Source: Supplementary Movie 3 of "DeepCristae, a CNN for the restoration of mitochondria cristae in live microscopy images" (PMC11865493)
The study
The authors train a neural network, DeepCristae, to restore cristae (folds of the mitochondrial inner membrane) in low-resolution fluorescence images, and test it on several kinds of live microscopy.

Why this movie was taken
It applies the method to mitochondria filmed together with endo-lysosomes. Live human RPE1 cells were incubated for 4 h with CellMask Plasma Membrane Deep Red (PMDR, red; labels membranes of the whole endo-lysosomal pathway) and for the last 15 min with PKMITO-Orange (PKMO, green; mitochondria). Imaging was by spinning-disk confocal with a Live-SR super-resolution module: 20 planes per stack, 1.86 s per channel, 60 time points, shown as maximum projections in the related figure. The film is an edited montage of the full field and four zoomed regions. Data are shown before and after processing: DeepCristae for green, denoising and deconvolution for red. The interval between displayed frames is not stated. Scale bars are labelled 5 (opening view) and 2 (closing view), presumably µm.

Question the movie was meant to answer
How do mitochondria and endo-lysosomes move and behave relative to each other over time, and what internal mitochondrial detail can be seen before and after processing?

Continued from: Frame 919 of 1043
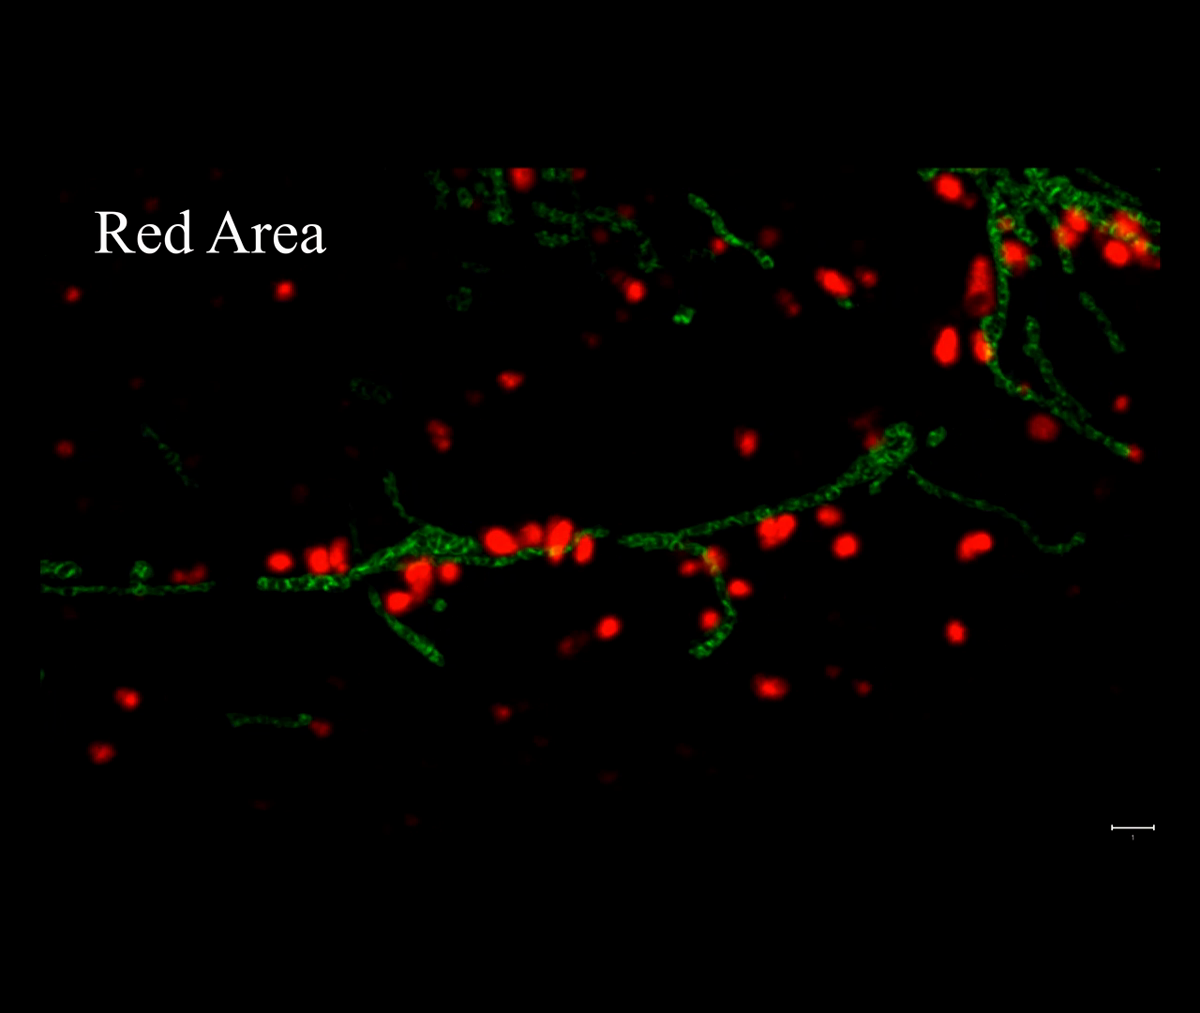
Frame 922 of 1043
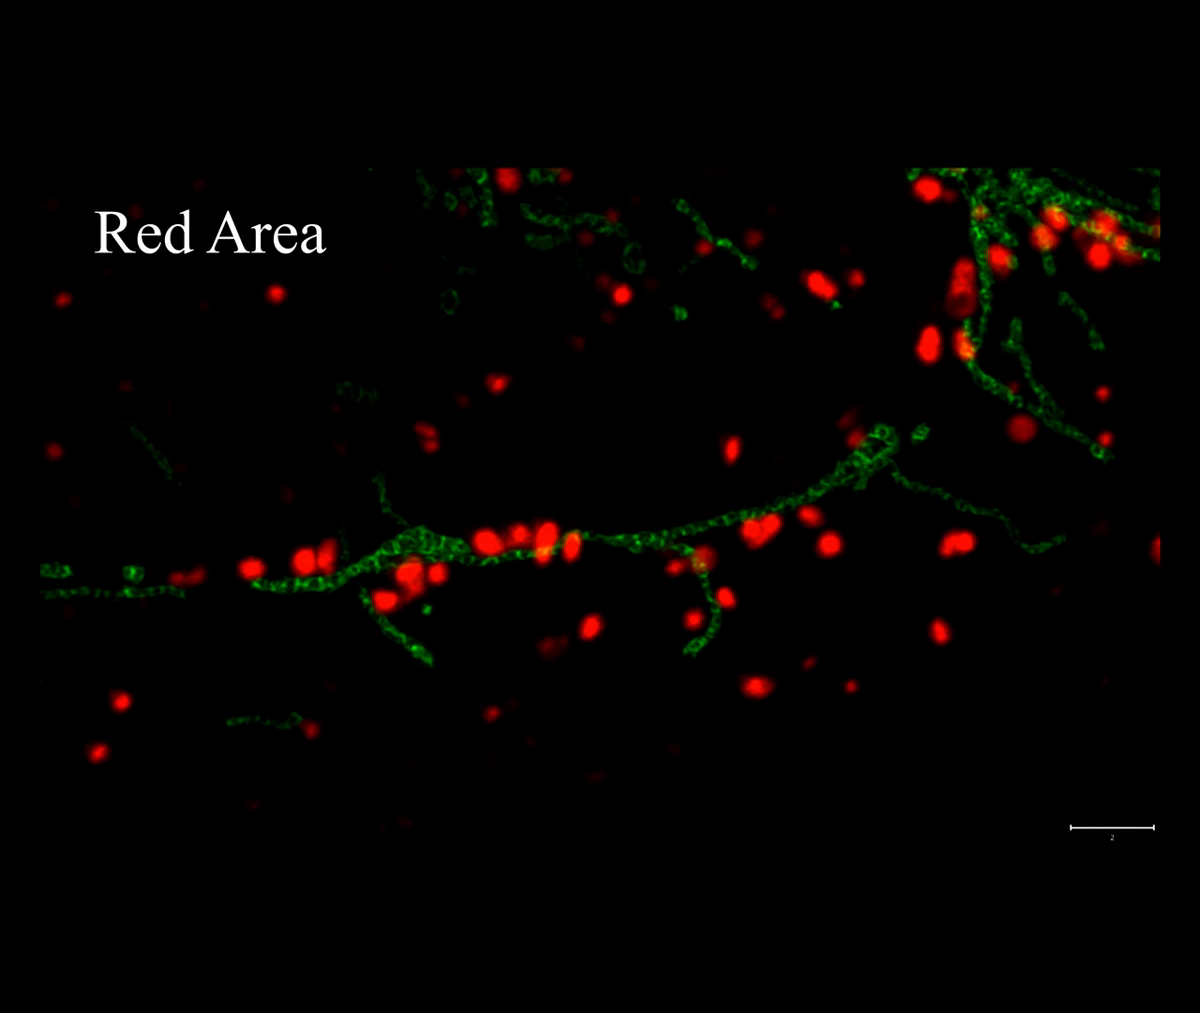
The two facing mitochondria complete their approach. The hooked mitochondrion's end now meets its partner, closing a gap that was still about 0.3 µm wide, and PKMO runs continuously across the former gap. This strengthens the reading of approach before fusion. Mitofusins and OPA1 normally join the outer and inner membranes, but neither is labelled. End-to-end docking or overlap in depth could look the same, and only exchange of contents or sustained joint movement would show true fusion. The endo-lysosome remains just behind the junction, about half a micrometre from it, so it accompanies the meeting without clearly sitting at the contact.

Other endo-lysosomes make short moves against the shared drift. One shifts about 0.3 µm outward to the outer tip of the central mitochondrion, and another slips from overlapping a tubule's tip near the dense mass to beside it. These small moves could be motor steps or tethered jiggling. The rest of the mitochondrial layout holds.

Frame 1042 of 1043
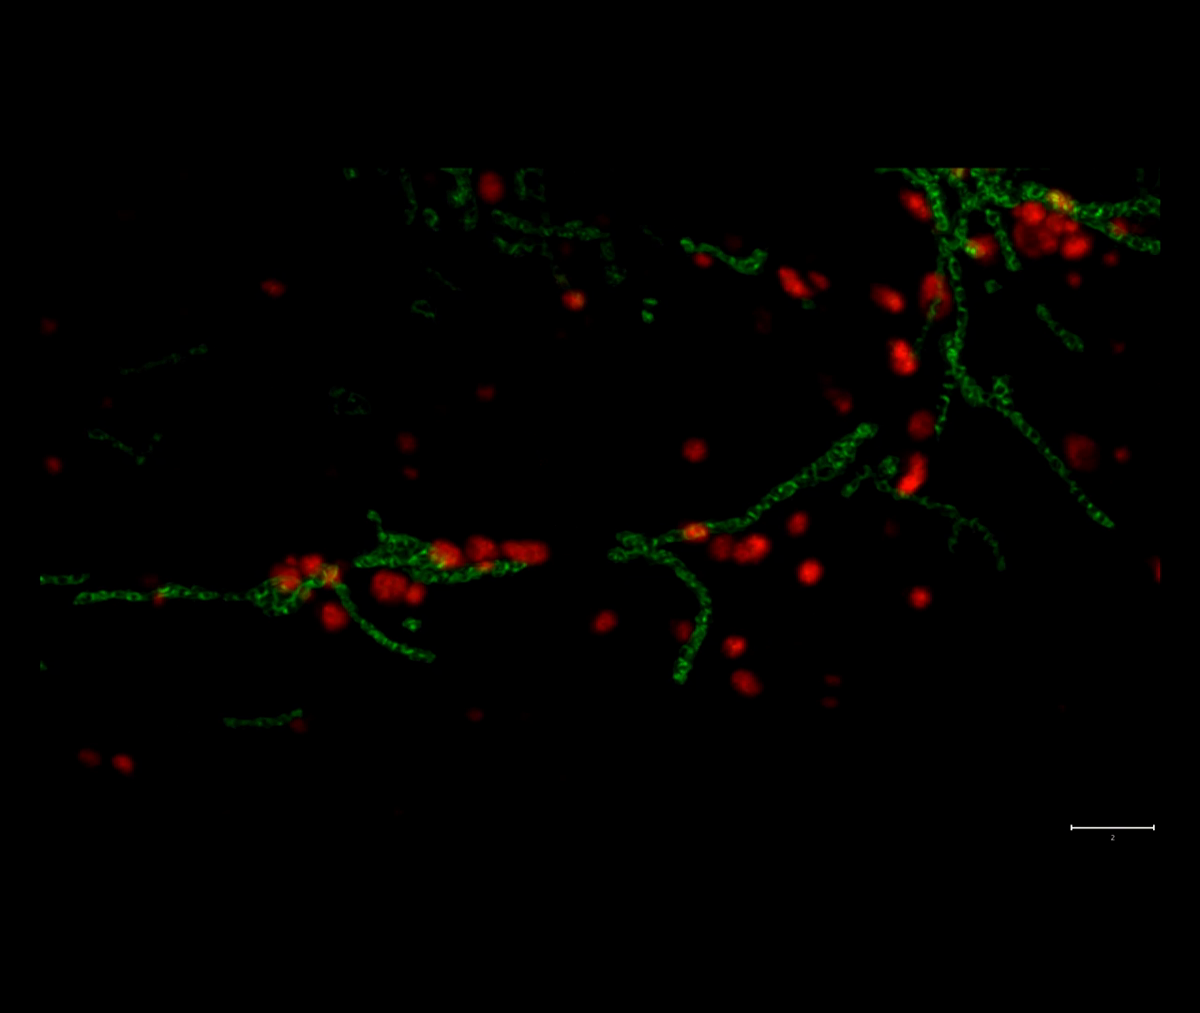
The meeting of the two facing mitochondria does not last. They part at the join within a few time points, where the film marks fission, and the gap grows to about 2 µm (bar as 2 µm). My approach-before-fusion reading therefore needs correcting: this was either brief "kiss-and-run" fusion followed by fission, or docking without membrane merger. An endo-lysosome stays near the left-behind tip, so it could have marked the break, but contact is unproven.

Later that tip gives up a piece of mitochondrion. An endo-lysosome leaves it and crosses the gap (the marked transfer) with a PKMO-positive fragment about half a micrometre long trailing directly behind. The endo-lysosome then overlaps the hooked mitochondrion's straight tubule, while the fragment lags, catches up and meets the facing end, which becomes forked. This looks like an endo-lysosome towing mitochondrial material from one mitochondrion to another, though both riding one microtubule would look the same, and docking cannot be told from fusion.

Elsewhere, the outer tubule advances until it meets the lobed piece beside the clustered endo-lysosomes, while a gap opens between that piece and the central mitochondrion. Near the dense mass, a thin tubule extends outward and a side tubule shortens to a knob, perhaps by fusion or retraction. PKMO cross-bars persist through this remodelling, so these mitochondria keep inner-membrane structure.

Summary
RPE1 mitochondria (PKMO) and endo-lysosomes (PMDR) share crowded cytoplasm beside the probable nucleus and extend into the periphery. Microtubule motors normally move both, though neither motors nor tracks are labelled. Frames 1–424 survey one held time point while the view enlarges and tilts, so they show layout, not movement. After restoration begins (by frame 247), PKMO shows cross-bars, probably cristae or groups of them. By frame 556, a solitary mitochondrion extends, recoils into waves, straightens and divides beside a cluster of endo-lysosomes; its ends lie about 2 µm apart. By frame 775, an arched mitochondrion parts from a tubule where an endo-lysosome sits. By frame 904, clustered endo-lysosomes loosen, then line up along paired mitochondria. Between frames 910 and 922, two mitochondrial ends approach and meet; they soon part, and by 1042 an endo-lysosome and a small mitochondrial fragment have crossed the gap. Most mitochondria stay tubular and keep internal structure. Frame numbers are not elapsed time: the 60 time points probably span about four minutes, and the montage replays them by region.

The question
Partly answered. Both systems move locally, with loose, temporary coupling: endo-lysosomes pause beside mitochondria, rearrange, leave and sometimes jump micrometres, while mitochondria slide, bend, part and meet (frames 424–556, 655–775, 781–904, 910–1042). Endo-lysosomes sit near all three clearest breaks: about 0.3–0.4 µm away when the solitary mitochondrion parts, beside the arch's lost link, and just behind the join of the two facing ends. Once, an endo-lysosome moves together with a mitochondrial fragment. Projection prevents proof of contact, and edits prevent continuous timing. Before restoration, PKMO shows tubules and uneven signal (frames 1–208); afterwards bright edges, dark matrix-like spaces and cross-bars appear (frames 316, 373, 1042). Restoration therefore makes detail readable, but this movie cannot verify each crista or follow individual cristae.

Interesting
First, the solitary mitochondrion recoiled and buckled several time points before it divided, just as an endo-lysosome cluster jumped to within half a micrometre of the site (frames 424–556). Tension was probably not what cut it; loss of a motor or tether at the tip may explain the recoil, and the endo-lysosomes may have helped division. The sequence is clear; the cause is uncertain. Image Drp1, ER and microtubules with single-plane PMDR, and test whether blocking lysosome recruitment (for example ORP1L loss) reduces such events.

Second, two mitochondrial ends met, showed continuous PKMO, then parted (frames 919–1042). This could be brief fusion or docking without merger. I am confident of the meeting, not of fusion. Photoactivate a matrix protein in one partner and look for transfer, with and without mitofusins or OPA1.

Third, an endo-lysosome crossed the gap between those mitochondria with a half-micrometre PKMO fragment trailing behind, and the fragment then met the receiving end (frames 922–1042). It might tow mitochondrial material between mitochondria, or both might share a microtubule. I am confident of the joint movement, less so of attachment or fusion. Label LAMP1, microtubules and a matrix protein, record faster, and ask whether fragments move without an endo-lysosome.

